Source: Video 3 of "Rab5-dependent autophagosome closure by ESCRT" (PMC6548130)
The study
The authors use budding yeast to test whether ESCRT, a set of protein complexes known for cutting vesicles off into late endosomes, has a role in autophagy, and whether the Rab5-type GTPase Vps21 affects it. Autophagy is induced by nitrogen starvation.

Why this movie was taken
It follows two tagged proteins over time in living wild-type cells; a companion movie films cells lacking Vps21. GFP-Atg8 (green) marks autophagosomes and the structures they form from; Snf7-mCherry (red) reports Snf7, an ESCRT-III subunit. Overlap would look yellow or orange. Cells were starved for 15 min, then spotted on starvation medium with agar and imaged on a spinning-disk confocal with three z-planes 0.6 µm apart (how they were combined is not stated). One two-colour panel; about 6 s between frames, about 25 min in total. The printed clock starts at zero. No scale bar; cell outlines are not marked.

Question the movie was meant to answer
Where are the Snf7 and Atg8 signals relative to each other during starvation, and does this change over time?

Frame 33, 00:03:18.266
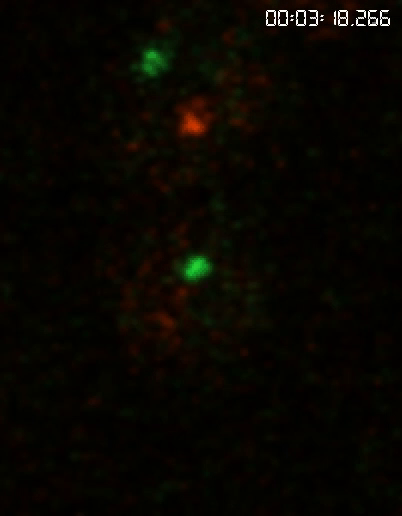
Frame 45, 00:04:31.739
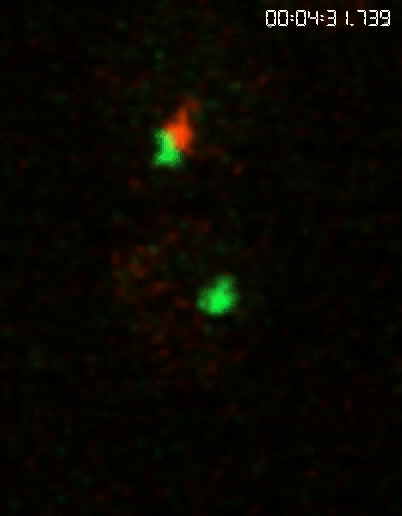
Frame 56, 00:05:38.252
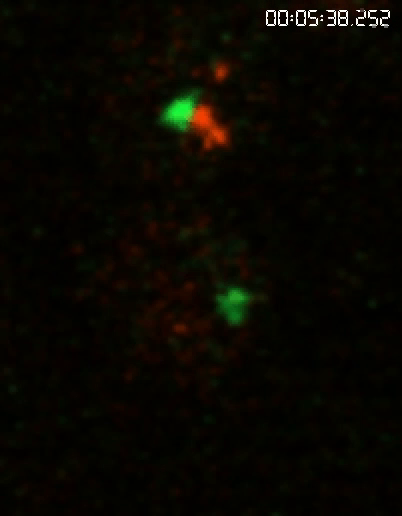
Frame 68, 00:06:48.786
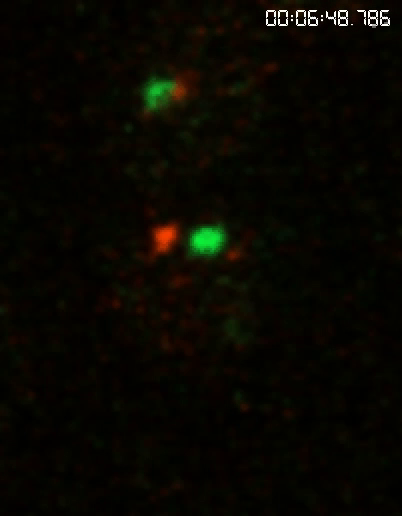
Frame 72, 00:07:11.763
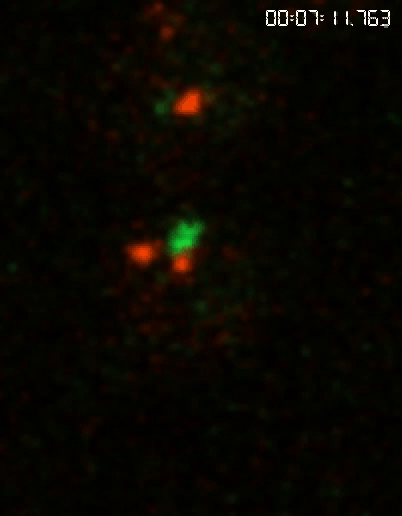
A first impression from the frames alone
Snf7 repeatedly sits at one edge or end of the Atg8 body instead of coating it. Frames: mixed signal lies at the border with elongated Snf7 at 4:19, Snf7 abuts one side at 4:31 and 5:38, overlap is confined to one end at 6:25-6:31, and a small Snf7 patch remains on the edge at 6:48. The lower cell shows a similar asymmetry at 7:11, 16:04 and 16:22-16:33. Established: a phagophore has one narrowing opening, and ESCRT-III acts inside membrane necks. Inference: a small Snf7 pool could mark the rim, while the larger Snf7 body beside it is probably an endosome cluster. An endosome docked at one spot would look similar.

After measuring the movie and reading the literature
ESCRT protein rides beside forming autophagosomes
In two starved yeast cells in one movie, a large blob of the ESCRT protein Snf7 often sits against one side of an Atg8-marked autophagy structure and moves with it (4 of 5 contact periods); it looks most like a neighbouring endosome cluster, and whether any Snf7 marks the autophagosome's opening cannot be told.

What cannot be settled comes first. The idea that a small Snf7 pool marks the phagophore rim needs a rim marker, an endosome marker or tomography, and none exists for this movie. The one substitute, locating the opening from gaps in the Atg8 ring, gave two usable frames and no support. Channel alignment is uncertain by about 10 px, so the mixed colour at the border cannot be read as a rim.

What is seen is solid. In the upper cell, frames 41-71, 31 of 32 Atg8 bodies touch a Snf7 object, nearly always on the same side (R = 0.88), with centres about 22 px apart and a quarter of the Atg8 mask shared. Snf7 forms one broad peak outside Atg8, with no border shoulder in the mean profile.

The two bodies also move together. After drift subtraction their steps correlate at 0.57. Applying the same touch rule to Snf7 from other frames gives 0.12 on average, and tracking Snf7 with no touch rule gives 0.52, so selection does not create the effect. Shared movement holds in 4 of 5 contact periods across both cells; the fifth, with five steps, shows none.

Several measurements limit the claim. Overlap (23%) exceeds the 6-14% of blurred touching discs. Outside the window, 36 touching bodies overlap by more than half, and 10 of 89 lower-cell bodies hold a Snf7 maximum well inside. Contact alone proves little in this window, because Snf7 from nearby frames also touches. Across the movie, 41% of larger Atg8 bodies touch no Snf7. The vps21-deletion movie has less deep overlap but no less touching, and its Snf7 is dim. So one-sided contact describes this event well; it is not a rule.

The likeliest explanation is an endosome cluster beside the autophagy structure. The paper places most starved-cell Snf7 on Pho8-marked compartments, and large perivacuolar ESCRT objects were shown elsewhere to be MVB clusters. Identity and attachment remain inference, and both organelles riding on one moving vacuole is possible.

The source paper scores colocalization as a percentage (Fig. 8) and shows, without comment, side-by-side Atg17 and Snf7 in ypt7-deletion cells (Fig. 10A). Fig. S5D shows the same protein pair only at low magnification. In human cells the ESCRT-III protein CHMP2A was already reported adjacent to LC3 puncta and partly at phagophore edges. The arrangement is therefore a yeast case of a known kind; the small addition is that the pair stays together while moving, in two cells of one movie.

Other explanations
1. A small Snf7 pool at the phagophore rim besides the endosome (about 20%). For: ESCRT's role in closure and Atg17-Snf7 interaction in the source paper; human CHMP2A partly at phagophore edges; overlap above the disc model, inner Snf7 maxima in 10 of 89 lower-cell bodies. Against: no border shoulder in the mean profile, inner maxima in only 2 of 30 bodies in the window. Deciding test, position of Snf7 relative to the opening, failed: only two frames gave a ring minimum, 164 and 74 degrees from Snf7. A faint pool would be hidden by blur, so it is not excluded.

2. Crowding near the vacuole without attachment (about 7%). For: contact stays 58-96% with Snf7 taken 1-12 frames away in the same window; in the upper cell the direction points roughly to the cell centre; one of five periods shows no shared movement, on 5 steps. Against: shared movement in the other four. Both organelles being carried by the same moving vacuole would also give it and is not excluded.

3. Channel misregistration or sequential exposure splitting one structure (about 3%). For: haze edges differ by about 7-12 px on the right side of the cells, so border overlap cannot be trusted at that scale. Against: direction changes between events (+3 degrees in 41-71, -128 in 97-107, lower cell overall R 0.18), and in that haze Snf7 is shifted left, opposite to the window's offset.

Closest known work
Nearest, opened at matching passages: PMC6054611. Human CHMP2A-GFP lies adjacent to LC3 puncta, a subset at the edge of phagophore-like structures, with immuno-EM. Same arrangement; differs in species, subunit and marker. What is left as new: the yeast Snf7 pair keeping contact and moving together over minutes, in 4 of 5 periods of one movie.
PMC6548130 (source, opened): same proteins; overlap scored, not side or movement in the passages read.
PMC5665648 (opened at passages): large perivacuolar ESCRT-III/Vps4 objects are MVB clusters; the passages read do not concern Atg8.
PMC9455592 (opened at passages): Snf7 mainly endosomal, small portion at the PAS.
PMC13142933 (review, opened at passages): curved rim and ATG8 proposed to recruit mammalian ESCRT.
Listing only: PMC10942982, PMC5626503.

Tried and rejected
- Shared movement as a product of choosing only touching Snf7: tested and rejected.
- Shared movement as stage drift: rejected, 0.3 px per step. The drift estimates of checks (search limit hit) and 30 (rough) are superseded for step-to-step drift.
- Fixed channel shift as the whole cause: rejected by changing directions; alignment stays uncertain by about 10 px.
- Video 4 as a ruler for the shift: its weak Snf7 excess is an arc whose central dip unmixing could cause; not used.
- Finding the phagophore opening from ring gaps: 2 usable frames, uninformative.
- Contact rate alone as proof of attachment: rejected, lagged Snf7 also touches often.

